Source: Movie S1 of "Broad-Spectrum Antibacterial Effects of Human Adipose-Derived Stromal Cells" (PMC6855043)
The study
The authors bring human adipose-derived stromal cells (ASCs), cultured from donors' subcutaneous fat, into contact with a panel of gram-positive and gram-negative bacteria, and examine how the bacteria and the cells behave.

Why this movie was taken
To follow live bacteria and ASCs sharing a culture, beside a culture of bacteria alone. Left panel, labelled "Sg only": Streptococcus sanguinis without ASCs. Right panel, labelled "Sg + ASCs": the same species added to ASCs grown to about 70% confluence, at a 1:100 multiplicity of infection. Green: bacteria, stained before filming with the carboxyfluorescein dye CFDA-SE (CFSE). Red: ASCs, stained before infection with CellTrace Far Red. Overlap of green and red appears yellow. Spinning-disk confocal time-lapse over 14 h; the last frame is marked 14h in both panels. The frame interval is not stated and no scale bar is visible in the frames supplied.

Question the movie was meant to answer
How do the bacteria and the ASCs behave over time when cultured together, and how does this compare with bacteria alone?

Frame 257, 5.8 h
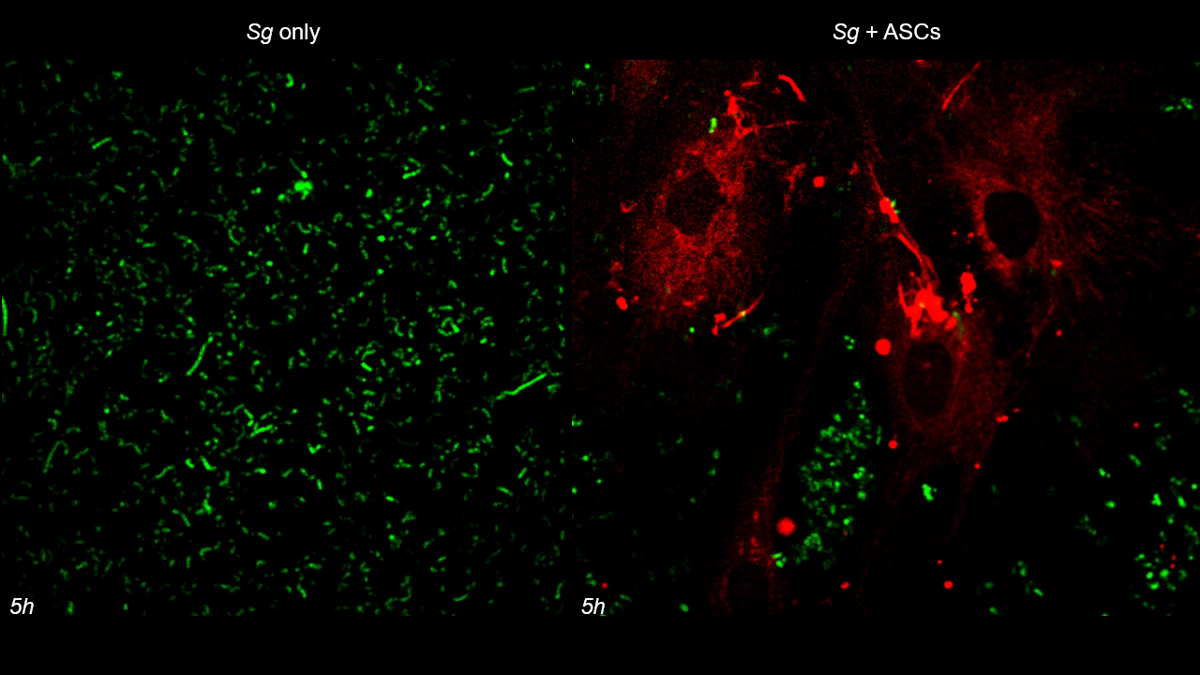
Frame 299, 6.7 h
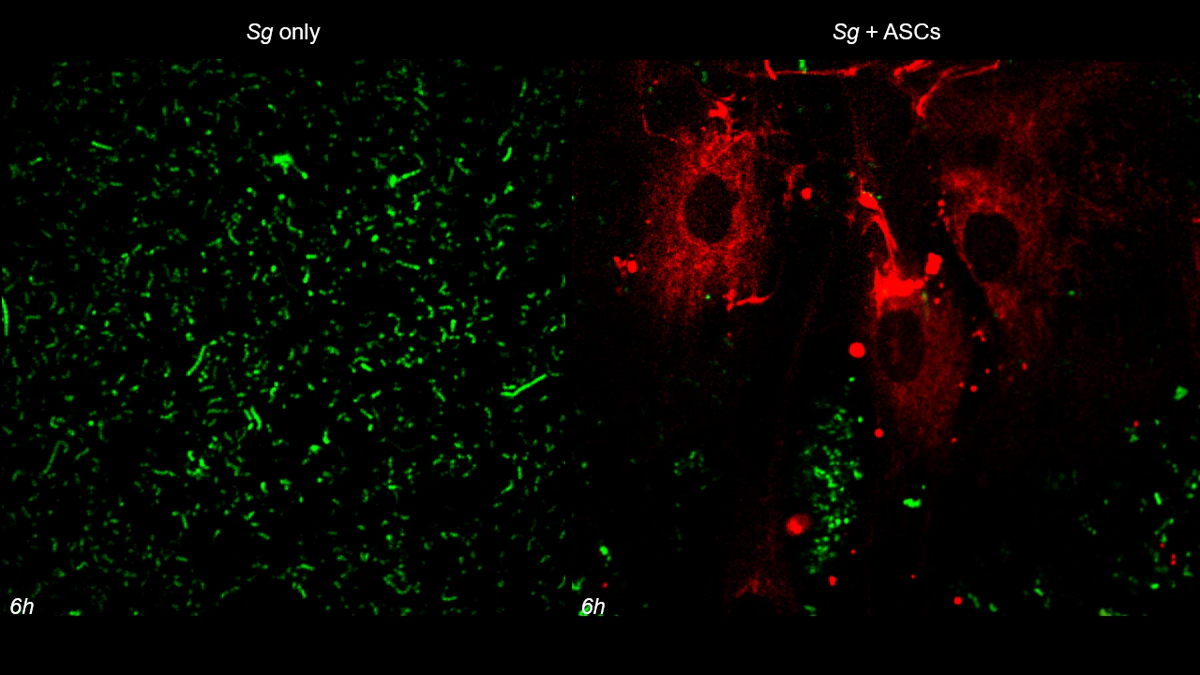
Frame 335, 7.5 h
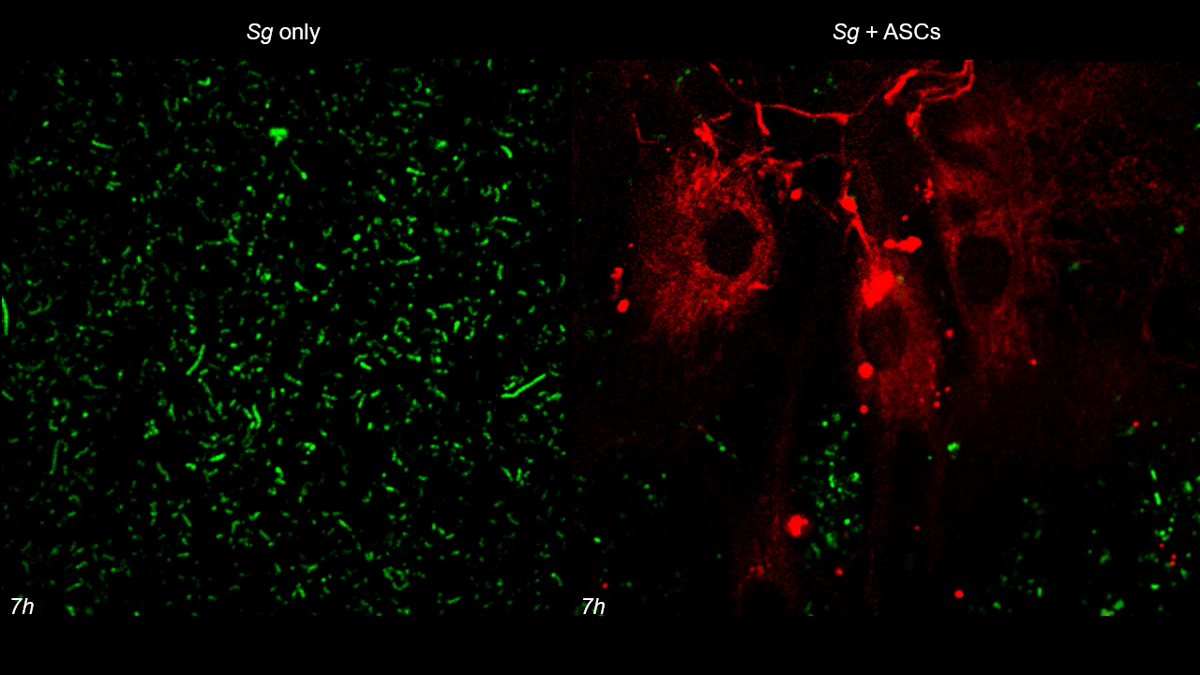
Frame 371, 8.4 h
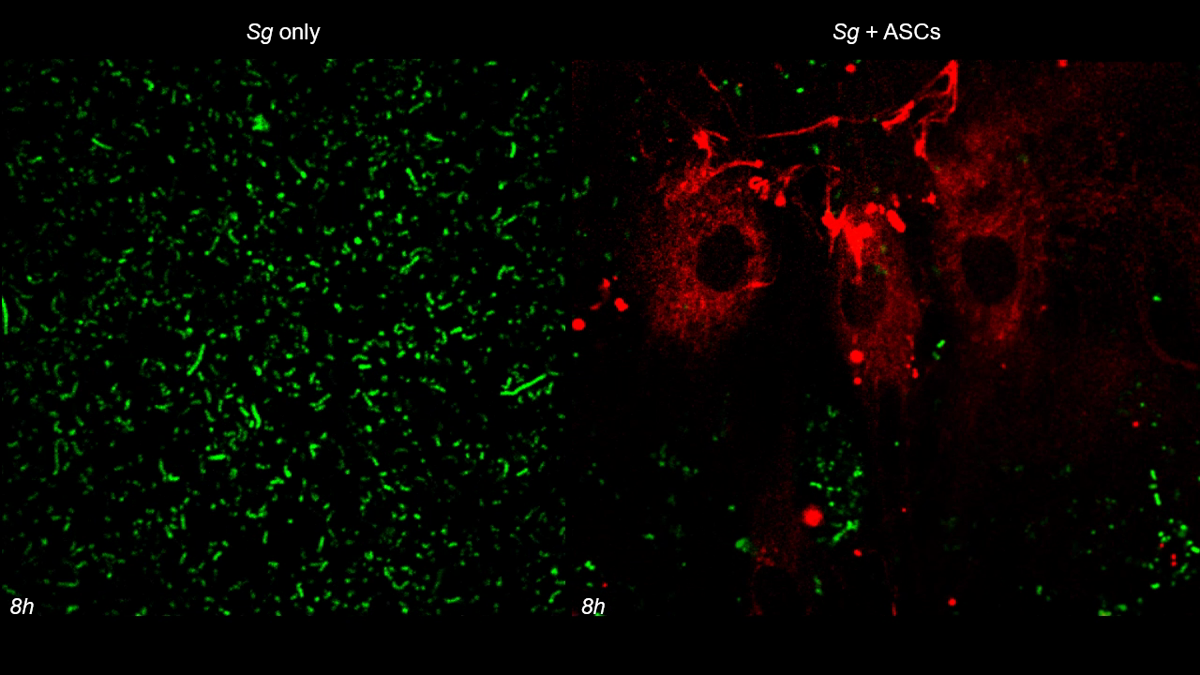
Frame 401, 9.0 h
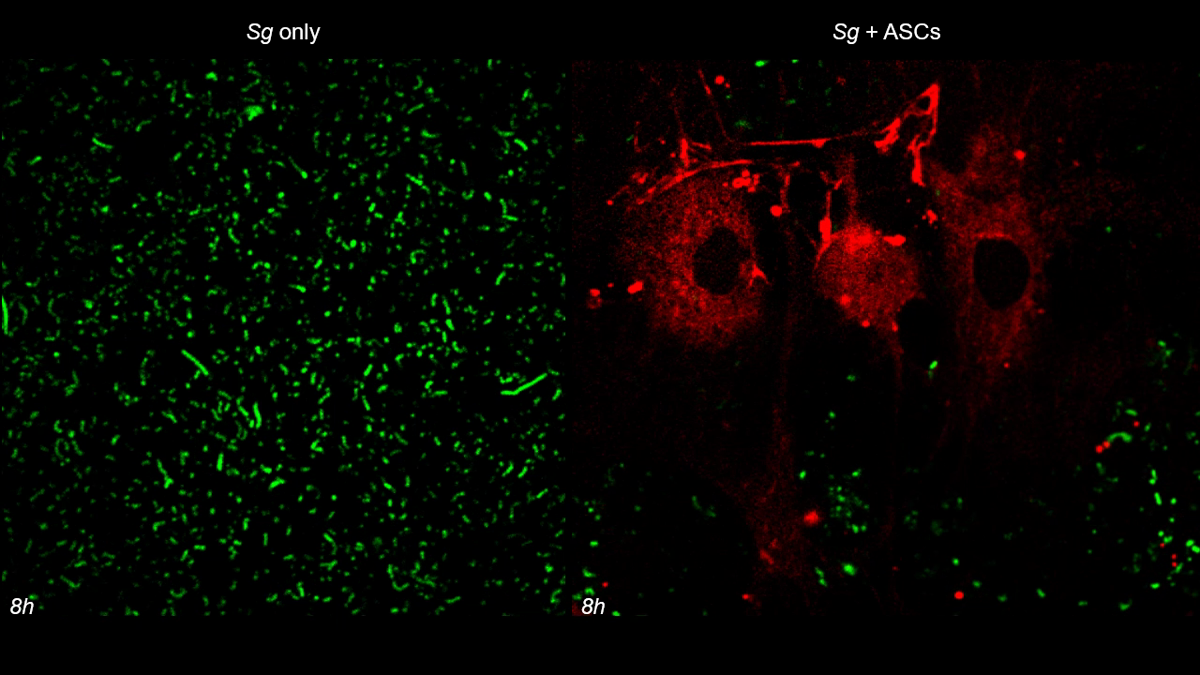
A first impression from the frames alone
Visible bacteria track uncovered substrate, so ASC coverage could account for part of their decline. Frames: labelled cocci lie mostly in dark spaces between ASCs. When the oval gap opens beside the daughters, cocci appear within it but few are seen over the adjoining thin ASC sheets. Thin cytoplasm extends into formerly open areas late in the movie as bacteria decline. Inference: ASCs spreading over the imaged plane may displace bacteria, cover them, lift them out of focus or take them up. A total count per field would then mix clearance with lost open substrate. This alternative needs testing before the fall to about a third is read as restraint or killing.

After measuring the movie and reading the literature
Visible bacteria sit between cells, yet thin there
In one filmed field the visible bacteria lie mostly in gaps between human fat-derived cells and usually vanish from view where a cell covers them, but about four-fifths of the fall in numbers came before most of the cell spreading, and bacteria also thinned in gaps that stayed open.

The first reader saw that the green streptococci lie in dark spaces between ASCs and asked whether spreading cells, rather than killing, explain the late fall. One test decides much of this and cannot be run: there is no z-stack, so bacteria hidden, lifted or eaten look the same. There is also only one usable field; Movie S2 has too few bacteria.

The pattern itself is real. From 3.4 to 12.5 h, density over cells is 0.12-0.19 of that in gaps, whereas Sg-only bacteria put through the same masks show no deficit, and pasted spots are detected as well over cells as in gaps. Deep inside cells the deficit is about ten-fold even in the first hour, although a simpler red-intensity test found nothing before 3 h.

Covering a patch goes with losing its bacteria. Of 100 tiles that became covered, 35 held bacteria; 33 decreased and 27 emptied. Only about a third of open tiles matched for time and density emptied. The tiles are clustered, two-thirds of the events fall at 10.4-11.9 h when red haze rises, and an earlier unmatched placebo also fell; but the loss remains in the 33 events at other times.

Cover is nevertheless not the main story. Visible bacteria fell from 112 to 57 by 10.8 h, about four-fifths of the eventual fall to 44, while cover rose only from 0.32 to 0.42; most covering came afterwards. Gaps should then have kept their density, but open density roughly halved (late/early 0.50, 0.31-0.80), nearly as much as the total (0.38), and at the lowest threshold the two cannot be told apart. The central gap thinned from 40 to 10 while mostly uncovered. Splitting the fall credits cover with 34-47% over the whole period, probably an overestimate given the haze, and about 16-36% before 10.8 h.

What removes bacteria from open gaps is untested: killing, slower growth, uptake at cell edges or detachment. The source reports fewer Sg colonies with ASCs at 6-12 h and uptake in fixed cells, so a real antibacterial effect is likely. The relative loss in this field is larger than the colony difference, which is compatible with some bacteria merely leaving view, but the two assays are not equivalent. The paper plots the fall without, in the text found, correcting for open area; the top of Figure 5 could not be seen. Competition for a surface is known. This is a modest caution about field counts.

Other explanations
1. Clearance, restraint or lift-off in open gaps, with cover negligible (about 0.2). For: order in time; open-density fall; source CFU data show fewer Sg at 6 h (Fig. 1b) and about 0.2-0.3 log fewer at 6-12 h (Fig. S2). Against: matched covered-tile loss.
2. Cover alone, bacteria merely hidden (about 0.05). For: deficit over cells from the first hour; uncovered tiles gain bacteria, 0.03-0.04 to 0.07-0.17, but the interval clearly excludes zero at 1 of 4 thresholds. Also the field ratio, with first 3 h to end 92 to 44 with ASCs and 355 to 705 without, is a relative loss of about 0.6 log, larger than the CFU difference; this is suggestive only, since CFUs and one confocal field sample different things. Against: loss in open gaps and order in time.
3. Focus, bleaching or dye dilution (about 0.1 as main cause). Against: sharpness 0.262 and 0.258, peaks 165 and 161 in detected objects. For: objects below threshold are not sampled; red levels jump at about 2.8-4.2 h and again at 11-12 h.
4. A red haze step at 11-12 h posing as cover: a real contributor, since 67 of 100 events fall at 10.4-11.9 h. But the loss also holds in the other 33: 0.316 to 0.108 against matched open 0.316 to 0.253.
5. Red masking green: rejected.
6. Bulldozing: no pile-up at cell edges.

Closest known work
PMC3172284 (opened, selected passages) is nearest: 'race for the surface' between U2OS cells and bacteria, with tissue-cell coverage measured and treated as decisive. Same: host cells and bacteria compete for substrate. Differs: other species and cells, flow, no test of how cover affects a field count of bacteria.
PMC6176048 (opened, selected passages): pre-cultured osteoblasts or S. aureus reduce later adhesion of the other.
PMC6855043 (source, opened): same movie and decline, no cover analysis.
PMC3716708 and PMC8913149: search results only, not opened.
Left as new: a count, in one field, of what happens to visible streptococci when an ASC covers their patch, and the finding that this does not explain most of the published-type decline.

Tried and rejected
- Absolute red thresholds: late haze inflates cover, so per-frame reference and several thresholds were used.
- Unmatched and time-shifted comparisons of covering events: one placebo also fell 42% (0.376 to 0.218, n=38; the other 0.273 to 0.253, n=44), so open tiles matched for density and time were added.
- Red-rank test at 0-3 h: null; deep-interior count used instead.
- Edge pile-up: not found.
- Uncovering as proof of hidden bacteria: not secure.
- Automatic oval-gap segmentation missed frames between about 453 and 513.
- Movie S2 as replicate: too few bacteria.
- My earlier wording that cover explains a third to a half was narrowed after the timing check.

